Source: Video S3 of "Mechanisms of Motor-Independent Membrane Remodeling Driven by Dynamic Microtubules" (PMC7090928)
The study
The authors mix giant unilamellar vesicles (GUVs), microtubules growing from stabilised seeds on glass, the end-binding protein EB3 and a membrane-attached protein that can bind EB3 and microtubules, to examine how membranes and microtubules interact. It is a cell-free system using pig brain tubulin.

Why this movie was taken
It is part of the detailed look at membrane behaviour at contacts with microtubules; no motor protein is listed for this movie. Left panel: red is both GUV membrane (the lipid Rh-PE) and mCherry-EB3, which cannot be separated by colour; green is His-GFP-MTLS, the linker protein, which attaches to nickel lipids in the membrane. Right panel: the same field in SiR-tubulin, marking microtubules, shown in grey. TIRF microscopy, channels taken one after another, every 3 s; the printed clock runs from 0 to 60 s. Scale bar 2 µm.

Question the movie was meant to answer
Does the GUV membrane change shape or position over time, and how does this relate to the microtubules nearby?

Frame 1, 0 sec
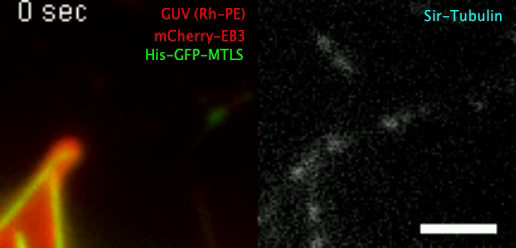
This cell-free system asks whether microtubules can reshape a membrane without motors. Tubulin adds mainly at the microtubule's plus end. In other work, EB3 prefers the young, GTP-rich lattice there and binds the older shaft more weakly. MTLS is anchored in the vesicle bilayer by its His tag on nickel lipids and binds EB3 or the microtubule. Many weak, renewable bonds could let membrane follow a growing tip or spread along an existing shaft, paying the cost of membrane bending and tension with adhesion energy.

At time zero, the GUV is already deformed. Its adherent part is drawn to a corner with a short rounded protrusion, rather than the smooth outline expected of a free vesicle. MTLS is concentrated along the straight edges meeting there, and patchy tubulin runs along much of both, so the linker has probably gathered where membrane contacts microtubules. The rounded tip may be membrane, EB3 or both, since they share a channel.

Tubulin also appears in a segment beyond the protrusion, roughly in line with it, perhaps a continuation of the same microtubule and a possible track. A separate microtubule lies free of visible membrane, and a small MTLS patch sits away from the vesicle. One frame cannot show whether the protrusion is advancing, or whether a growing end is pulling it.

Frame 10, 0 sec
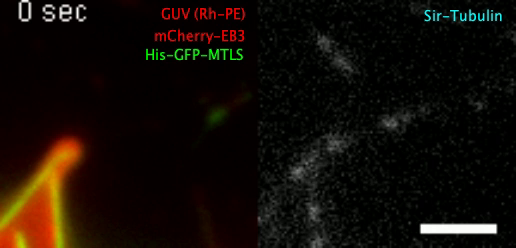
The system shows no change here because no experimental time has passed: the clock still reads 0 s and this is the same time point held on screen. The unchanged protrusion, MTLS-rich edges and tubulin segments therefore say nothing yet about whether the membrane is stably anchored, stalled or about to move.

One detail refines the earlier note. The small MTLS patch away from the vesicle has a faint thread running through it and lies near the outward continuation of the patchy tubulin line that begins at the protrusion. The linker there may sit on a small piece of membrane attached to the same microtubule or a neighbouring one, though the tubulin signal is too broken to prove a continuous track. If adhesion to that track can draw membrane outward, the protrusion should lengthen along this line once the clock advances.

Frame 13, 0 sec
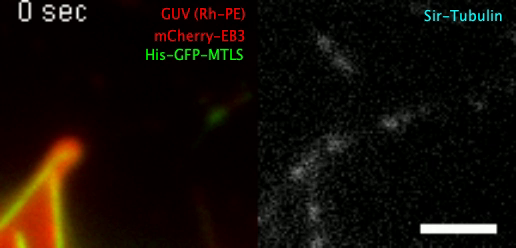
The system again shows no change, because the clock still reads 0 s and this is the same time point held on screen. The steady protrusion is therefore not evidence of stable anchoring.

The held view does show how the linker is arranged. MTLS continues from one straight edge into the protrusion as a narrow line, while the rounded end has proportionally more of the shared membrane and EB3 signal. The linker is probably bound along a microtubule that enters the protrusion, with looser membrane bulging around it. An EB3-rich growing end could give a similar signal, and the tubulin is too patchy to show where a microtubule ends. If adhesion along a shaft is drawing membrane out, the MTLS line should lengthen with the protrusion over tubulin that is already there. If a growing end is leading, tubulin and membrane should advance together.

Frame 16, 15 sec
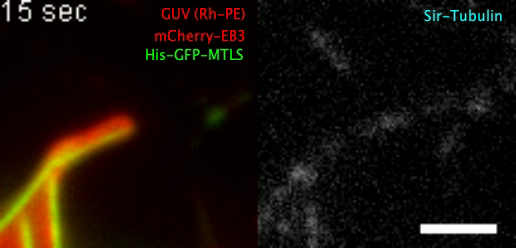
The membrane is now spreading outward along a microtubule. Over 15 s the short protrusion lengthens by about 1.5 µm into a blunt tubule, averaging about 0.1 µm/s. It bends at the vesicle corner and follows the tubulin line that lay ahead of it. Its tip now overlaps a tubulin segment already present at time zero, and tubulin still continues beyond it. This favours spreading along an existing shaft over pulling by a growing end, and the average speed is also higher than plus ends often grow in vitro. The patchy tubulin could still hide a second, growing microtubule.

MTLS forms a line along one flank to near the tip, while membrane and EB3 signal fills the other, although imaging the channels in turn could exaggerate this offset. New linker-microtubule bonds at the front probably pay the cost of bending and tension, while the vesicle supplies lipid. The more distant MTLS patch has barely moved, so the tubule has not reached it.

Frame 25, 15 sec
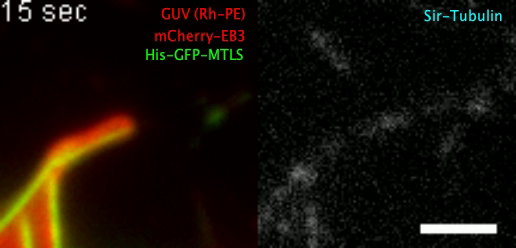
The system shows no change here, because the clock still reads 15 s and this is the same time point held on screen. The tubule's fixed length is therefore not a pause in spreading.

The held view does show that the linker is unevenly distributed. MTLS is strongest relative to the shared membrane and EB3 signal along the straight vesicle edges, and weaker along the tubule toward its tip. The older contacts have probably had longer to gather linker, while the new front has advanced with fewer bonds and is still recruiting MTLS by diffusion in the bilayer. Extra EB3 near the tip could lower the ratio in the same way. If recruitment lags, the MTLS line on this stretch should strengthen as the contact ages.

A further MTLS line lies within the adherent part of the vesicle, between the two edges, near patchy tubulin, so the membrane probably holds more than two microtubules.

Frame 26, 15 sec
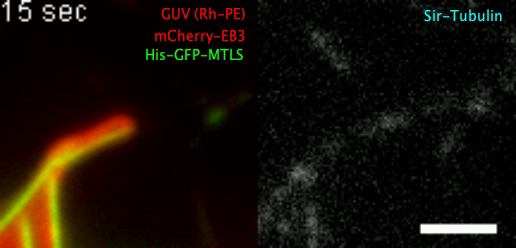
The system shows no change, because the clock still reads 15 s and this is the same time point held on screen. It gives no new evidence on whether the tubule is still spreading.

The bend at the tubule's base does suggest how the tracks are arranged. The tubule leaves the longer straight edge at an angle of roughly 25 to 30 degrees, turning within about a micrometre. Microtubules are stiff, and one free shaft would rarely bend so sharply. The membrane is therefore probably passing from one microtubule to another where they cross or touch, and a bright tubulin spot at this corner fits overlapping shafts. This qualifies the earlier idea that a single microtubule runs from the vesicle edge into the protrusion. MTLS remains continuous through the bend, so fluid membrane could carry linker from one track to the next. A single microtubule bent by attachments to the glass or membrane is still possible.

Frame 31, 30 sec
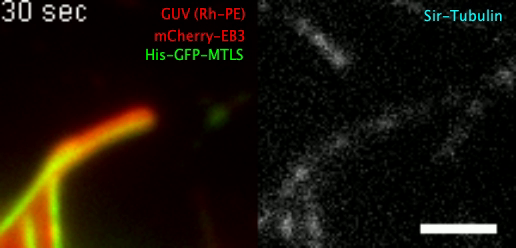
The membrane is still spreading outward, but more slowly. The tubule gains about 0.6 µm over these 15 s, averaging 0.04 µm/s, less than half its earlier rate. Membrane drawn from the vesicle may be raising tension, or the front may be meeting fewer binding sites. This speed is nearer to plus-end growth in vitro, about 0.01 to 0.03 µm/s in one EB3 assay (PMC6398475), so speed alone now argues only weakly against a growing end. Faint tubulin still runs about 0.4 µm beyond the tip, however, which favours spreading along an existing shaft, although it reaches less far ahead than at 15 s.

MTLS has strengthened by roughly a fifth at the bend and along the whole tubule, and by a little less on the vesicle edges. Recruitment is therefore not confined to the older contacts, though the tubule still holds less linker relative to membrane and EB3 than the bend does. Tubulin now traces a more continuous curve through the corner, so my two-track explanation is less secure: one bent microtubule would also fit. The distant MTLS patch stays in place, still unreached.

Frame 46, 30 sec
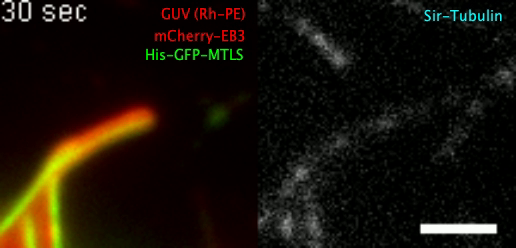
The system shows no change, because the clock still reads 30 s and this is the same time point held on screen. It cannot tell us whether the slowing of the tubule has continued.

The held view does clarify the distant MTLS patch. It overlaps a separate tubulin segment that runs obliquely to the tubule's path, so the linker there is probably held on a neighbouring microtubule, perhaps with a membrane fragment. This makes the neighbouring-track option in my early note more likely than a continuation of the same shaft. The faint tubulin beyond the tubule's tip points toward this oblique segment, and the two may cross or meet. If so, a membrane that spreads by adhesion alone could continue, switch tracks or branch there, since each shaft offers binding sites. A membrane held only by a growing end should instead follow that end. The tip is still about 1.5 µm short of the patch, so this remains untested.

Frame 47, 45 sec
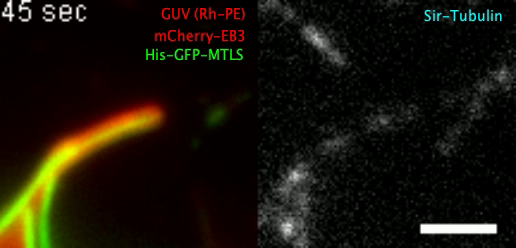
The membrane is now rearranging more around the vesicle than at the tubule's front. The tubule gains only about 0.25 µm, or roughly 0.02 µm/s, so spreading has slowed again. The MTLS line along the vesicle's shorter edge has meanwhile bowed inward by about 0.2 to 0.35 µm, and tubulin has shifted with it. Its distance from the inner MTLS line has roughly halved, from about 0.7 to 0.4 µm, while the inner line now runs up to meet the longer edge.

The membrane has withdrawn farther than the microtubule, by up to about 0.7 µm. Membrane and EB3 signal at the outer line falls by about half or more away from the corner, while MTLS there stays almost as strong. Rising tension has probably peeled much of the membrane off this shaft after first pulling the shaft inward through MTLS. Linker may have stayed on the microtubule after leaving its lipids, or a thin, linker-rich strip of membrane may remain. The shaft could also have relaxed after losing another attachment.

MTLS strengthens further at the bend, then drops sharply just past it and continues more weakly almost to the tip. Tubulin no longer clearly extends beyond the tip, which leaves the front possibly near a shaft's end. The tubule has not reached the neighbouring microtubule.

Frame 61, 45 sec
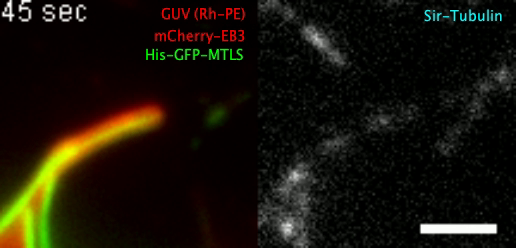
The system shows no change, because the clock still reads 45 s and this is the same time point held on screen. It cannot tell us whether the tubule has stalled.

The held view does show how the linker is distributed. The sharp drop in MTLS just past the bend would fit two overlapping microtubules near the bend giving way to a single shaft beyond it, or a region of denser linker around the corner where several contacts meet. Either way, linker remains along the single visible line almost to the tip, so the tubule stays bound along most of its length.

Patchy tubulin fades at about the tubule's tip, so membrane and microtubule may now end together. A growing end leading the membrane should carry an EB3 comet, yet the shared membrane and EB3 signal shows no distinct spot there. Membrane dye could hide a weak comet, so the front may be sitting at a growing end or at one that is no longer growing.

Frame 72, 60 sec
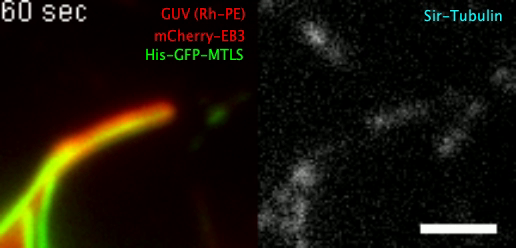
The membrane is still moving outward at a slow pace. The tubule gains about 0.3 µm in 15 s, or roughly 0.02 µm/s, similar to the previous interval, so the front has not stalled. Outer tubulin shows about 0.3 µm farther out than at 45 s and still ends close to the tip. Tubulin already reached about this far at 0 and 30 s, however, so the microtubule need not have grown: its signal may simply have dimmed and recovered. Over the whole minute, this fits membrane spreading quickly along an existing shaft and slowing as it nears the place where tubulin fades. A slowly growing end ahead of the membrane, or rising tension, could each set the late pace. No distinct EB3 spot marks the tip, though membrane dye could hide one.

MTLS extends with the tubule, so the new stretch keeps recruiting linker. Around the vesicle, the shorter edge moves inward only slightly, so the earlier rearrangement has slowed. Its outer microtubule remains rich in MTLS and poor in membrane although it now hardly moves, so that separation is not just motion between the channels. The separate MTLS patch stays in place, about 1 µm ahead, so track switching or branching remains untested.

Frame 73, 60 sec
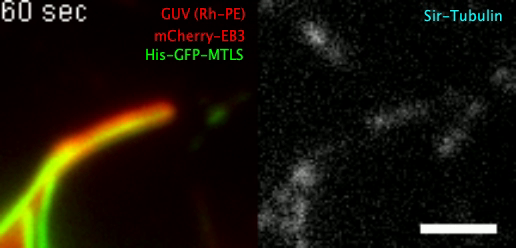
The system shows no change, because the clock still reads 60 s and this is the same time point held on screen. It cannot tell us whether the tubule would keep advancing.

The held view refines how linker is arranged along the tubule. MTLS does not simply weaken from bend to tip: after the bend it dips over roughly half a micrometre or a little more, recovers by about a fifth along the middle, and fades again near the tip. Contact age alone should give a steady decline, so this weakens that explanation as the only one. The dip falls where tubulin is also faint, and the recovery roughly matches the outer tubulin segment, so MTLS may track how closely membrane meets a microtubule. The match is only partial over time, because at 45 s tubulin was brighter just past the bend and MTLS still fell there. Membrane could be bridging two shafts here, or one shaft could be lifting slightly from the glass and dimming in TIRF.

Over the minute, the membrane has extended about 2.7 µm along tubulin without a listed motor, which fits adhesion-driven spreading, with any contribution from growth unproven.

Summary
MTLS, anchored in the vesicle bilayer, binds microtubules directly or through EB3. Many weak bonds can draw fluid membrane along a shaft, with adhesion energy paying for bending and tension. At 0 s, linker-rich vesicle edges lie along patchy tubulin and meet at a short protrusion. By 15 s this has become a tubule about 1.5 µm longer. It gains about 0.6 µm by 30 s, then about 0.25 and 0.3 µm in the two later intervals, or 2.7 µm in all. MTLS strengthens along vesicle edges, bend and tubule alike, and extends with the tubule. Between 30 and 45 s the shorter vesicle edge bows inward with its tubulin, and much of the membrane leaves that microtubule while MTLS stays on it.

Tubulin at 0 s already reached about as far as the final tip, so spreading along an existing shaft is the best overall explanation. Late growth of the microtubule is neither shown nor excluded. The front slows as it nears the place where tubulin fades, so reaching a slowly growing end is one possible cause, beside rising tension.

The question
Yes, the membrane changes both shape and position. The tubule lengthens in every 15 s interval, while the shorter vesicle edge moves mainly between 30 and 45 s. The movie answers this part clearly.

It answers the relation to microtubules only partly. The 0 and 15 s frames show the tubule advancing over tubulin that was already there, and the 45 s frame shows tubulin shifting with the vesicle edge. Speckled, fluctuating tubulin signal hides microtubule ends, and EB3 shares a channel with membrane, so growing ends cannot be identified. This movie has no control without MTLS. A companion movie that lists EB3 but not MTLS shows largely rounded vesicles crossed by microtubules, in the frames I saw, which fits a role for the linker without proving its necessity.

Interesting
1. The tubule slows at least fivefold, from about 0.10 to 0.02 µm/s. Rising membrane tension, scarce linker, fewer binding sites or arrival at a microtubule end could cause this. The force needed to draw a tube rises with tension (PMC4557341). I am confident of the slowing but not of its cause. Changing vesicle tension osmotically or by micropipette, varying MTLS density and marking microtubule ends would separate these.

2. Two MTLS lines beneath the vesicle draw together, from about 1 µm apart to 0.35 µm. The inner line shifts first, toward the shorter edge, and from 30 to 45 s that edge moves inward with its tubulin. Membrane then retreats farther than the outer microtubule, leaving it rich in MTLS and poor in membrane through 60 s. Membrane tension may gather microtubules through MTLS until the contact partly peels. I am confident of the movement and separation, but a shaft could be relaxing after losing an attachment, and linker could remain on the shaft or on a thin strip of membrane. Firmer anchoring of shafts, tension changes and a membrane dye distinct from EB3's label would test this.

3. MTLS patches sit on an oblique neighbouring microtubule, with a second, fainter one clearer by 45 s, while the free microtubule shows none. The main patch adjoins a short, steady rod seen in the membrane and EB3 channel, which may be a stabilised seed binding EB3 or a membrane fragment. Membrane is not required for such spots: a companion movie listing no vesicles shows MTLS on microtubule tips, shafts and short rods. I am fairly sure of the location and unsure of the cause. A membrane dye distinct from EB3's label and a seed label would decide.

